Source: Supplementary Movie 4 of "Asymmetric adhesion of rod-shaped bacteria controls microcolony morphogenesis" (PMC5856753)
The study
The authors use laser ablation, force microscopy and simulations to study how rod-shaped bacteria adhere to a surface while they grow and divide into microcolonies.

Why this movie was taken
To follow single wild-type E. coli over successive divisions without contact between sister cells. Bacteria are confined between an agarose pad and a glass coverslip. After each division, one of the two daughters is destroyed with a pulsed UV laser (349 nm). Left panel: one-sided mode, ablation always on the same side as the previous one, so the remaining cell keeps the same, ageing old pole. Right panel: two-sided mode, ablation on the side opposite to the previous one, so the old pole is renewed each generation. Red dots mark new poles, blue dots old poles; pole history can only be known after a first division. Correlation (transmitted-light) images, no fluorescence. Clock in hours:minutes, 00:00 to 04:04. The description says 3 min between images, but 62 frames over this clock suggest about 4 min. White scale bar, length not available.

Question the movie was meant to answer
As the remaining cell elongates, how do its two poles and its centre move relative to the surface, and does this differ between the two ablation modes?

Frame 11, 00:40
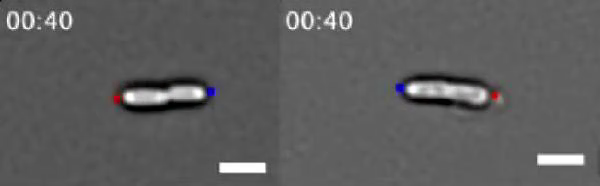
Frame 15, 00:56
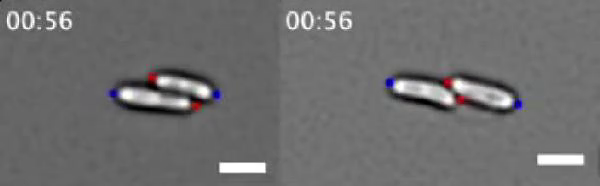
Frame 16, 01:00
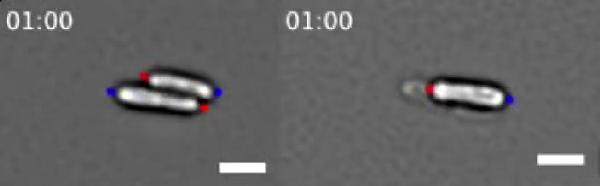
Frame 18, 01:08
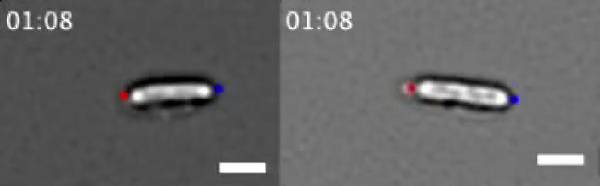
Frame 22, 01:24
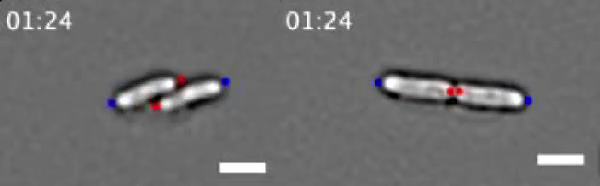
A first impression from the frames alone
The survivor's recoil at a sister's death depends on whether the pair has already buckled. Seen: when the sister is killed while the pair is in line or only slightly offset, the survivor's old pole moves inward along the cell axis. By eye this is about 0.15-0.27 of a scale bar (one-sided by 01:52, 02:16, 03:12, 03:36, 03:56; two-sided by 01:52, 02:12, 03:00, 03:40). When the pair is already largely side by side, the old pole shifts inward by about a tenth of a bar or less and the survivor mainly pivots (two-sided 00:40, 02:36; one-sided 01:08, 01:28, 02:44). Partly overlapped pairs are intermediate (two-sided 01:00 and about 01:32). Inference: mutual pushing stores axial load in the outer contacts or the agar. Buckling discharges it, and otherwise ablation does. The notes left stored stress and a pull from the collapsing envelope undecided. A pull through an unsevered junction also predicts large recoil in in-line pairs, but pairs whose new poles had already stepped past each other (one-sided 01:48 and 03:08) still recoiled, which leans toward stored stress. Agar rebounding into the emptied space is a third possible drive.

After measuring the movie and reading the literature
Killing a sister makes the survivor spring back
When one of two newly divided bacteria was destroyed by laser while the pair lay end to end or only slightly offset, the survivor's outer end jumped inward in 12 of 12 events, whereas after the pair had slid well past each other it moved little in 5 of 6, which fits (but does not prove) a spring-like load stored by mutual pushing.

Two sister E. coli under agarose push against each other, because each is held most strongly at its outer, older pole. The source paper infers this tension and shows it ending when the pair buckles and the sisters slip alongside each other. This movie shows another ending, which I did not find described there.

The decisive tests of mechanism (1 s imaging of ablation, a septum marker, beads in the gel, ablation in an adhesion mutant) cannot be run from these files. The motion is seen; its cause is inferred.

I measured all 18 ablations in the two lineages. In 12 of 12 events with the pair in line or slightly offset, the survivor's old pole moved inward, by 0.14-0.41 scale bars (mean 0.24). In 5 of 6 events after the pair had slid well past each other it moved 0.11 or less; the sixth (two-sided 01:32) recoiled by 0.24. Recoil falls with overlap (rho -0.78, permutation p=0.0003) and image-based tips agree. Inside each class the trend is not significant, so this is a two-class contrast, and overlap is tied to time since septation. None of 170 ordinary single-cell end steps moved inward by more than 0.13. Background shifted 0-1 px at ablation and debris, where readable, 0-2 px.

Stored load is the likeliest cause. The survivor translates and does not shorten. In Movie 5 a pair buckling with no laser pulls its outer poles inward by about 0.5 and 0.8 µm, with almost no turn of the pair axis. All 5 wild-type pairs examined in three movies retreat at buckling. Two clearly stepped pairs recoiled on ablation, against a pull through an uncut junction; for in-line pairs that pull remains possible.

Three results go against a simple version. Recoil does not track preceding creep (rho -0.05). Buckling plus ablation retreat do not add up to the same total (0.14 vs 0.24). The one mutant pair retreats less, but Fig. 3c shows nearly equal focal force in that mutant, so adhesive links versus gel is open.

The nearest known work is the source paper itself: tension, buckling speed (Supp. Fig. 4), stretched pole links (Fig. 3e). Ablation appears only as Acell and growth rate (Fig. 2c, Supp. Fig. 5). One point deserves a check: asymmetry from growth alone is 0.29 and 0.22, and 0.47 and 0.45 if the ablation step is counted; the Methods I read do not say which was used. The sign stays positive, so the paper's conclusion stands.

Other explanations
PULL BY THE COLLAPSING SISTER (about 20% as main drive). For: large recoil is mostly in end-to-end pairs; the remnant's outer end stays about where the sister's pole was while the shell becomes a short stub (by eye), so an anchored shrinking shell could draw the survivor in. Against: two stepped pairs recoil; retreat of like kind occurs at buckling with no dead shell. Not excluded for in-line pairs. Needed test (1 s imaging with a septum marker) cannot be run.
GEL REBOUND INTO THE VACATED SPACE (about 10%). For: confined elastic gel. Against: rebound of the emptied side should push the survivor outward; only gel compressed ahead of the old pole has the right sign. Debris beside the cell shifts 0-2 px in 6 of 6 readable late events, so no broad sideways shift of material, but debris may not be fixed to gel. The authors' furrow test (peer review Fig. 1) looks for lasting furrows, not elastic strain. Bead test not available.
TIME SINCE SEPTATION instead of overlap: not separable at n=18 (partial rho -0.52 overlap, -0.22 delay).
ARTEFACT: dot placement (image tips agree), drift and ordinary pole jitter (0 of 170) do not explain it. A cavitation blast would push neighbours away (authors' reply), the opposite sign.

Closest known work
PMC5856753 (source; opened) is the nearest: same setting, tension between daughters, buckling release measured, stretched pole links in Fig. 3e and model. What is left as new: the inward recoil at ablation, its near absence after slip, and the possible contribution of that step to Acell.
PMC4208374 (opened, keyword passages): E. coli under agarose, friction and elastic compression at colony scale; no sister ablation or pole recoil in those passages.
PMC4999543 (opened, keyword passages): fast mechanically driven daughter separation in Actinobacteria; stress released at division, but no ablation or recoil from substrate contacts found in it.
PMC6180060 (search opening only): colonies under agarose as active nematic.
Ten-search limit not exhausted; searches 25, 26, 27, 31, 32, 33, 35, 38 returned only the source paper as directly relevant. Open PMC subset only.

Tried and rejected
Recoil proportional to outward creep: no relation (rho -0.05). Conservation of total retreat: not found (0.14 vs 0.24, p=0.04). Graded dependence inside each overlap class: not significant. Survivor shortening: rejected, length rises in 18 of 18. Rotation as the cause of Movie 5 retreat: rejected, pair axis turns 1.7 degrees. Drift: rejected; debris matching failed (r below 0.8) in 12 of 18 events and was not used there. One-sided 01:48 and 03:08 as clear stepped pairs: weak. Movie 2 as adhesion control: n=1, poor timing, and Fig. 3c gives nearly equal forces. Early Movie 3 readings of the right-hand cell were spoiled by the drawn arrow and not used; Movie 3 retreat is on a fixed axis, so pair rotation may inflate it.

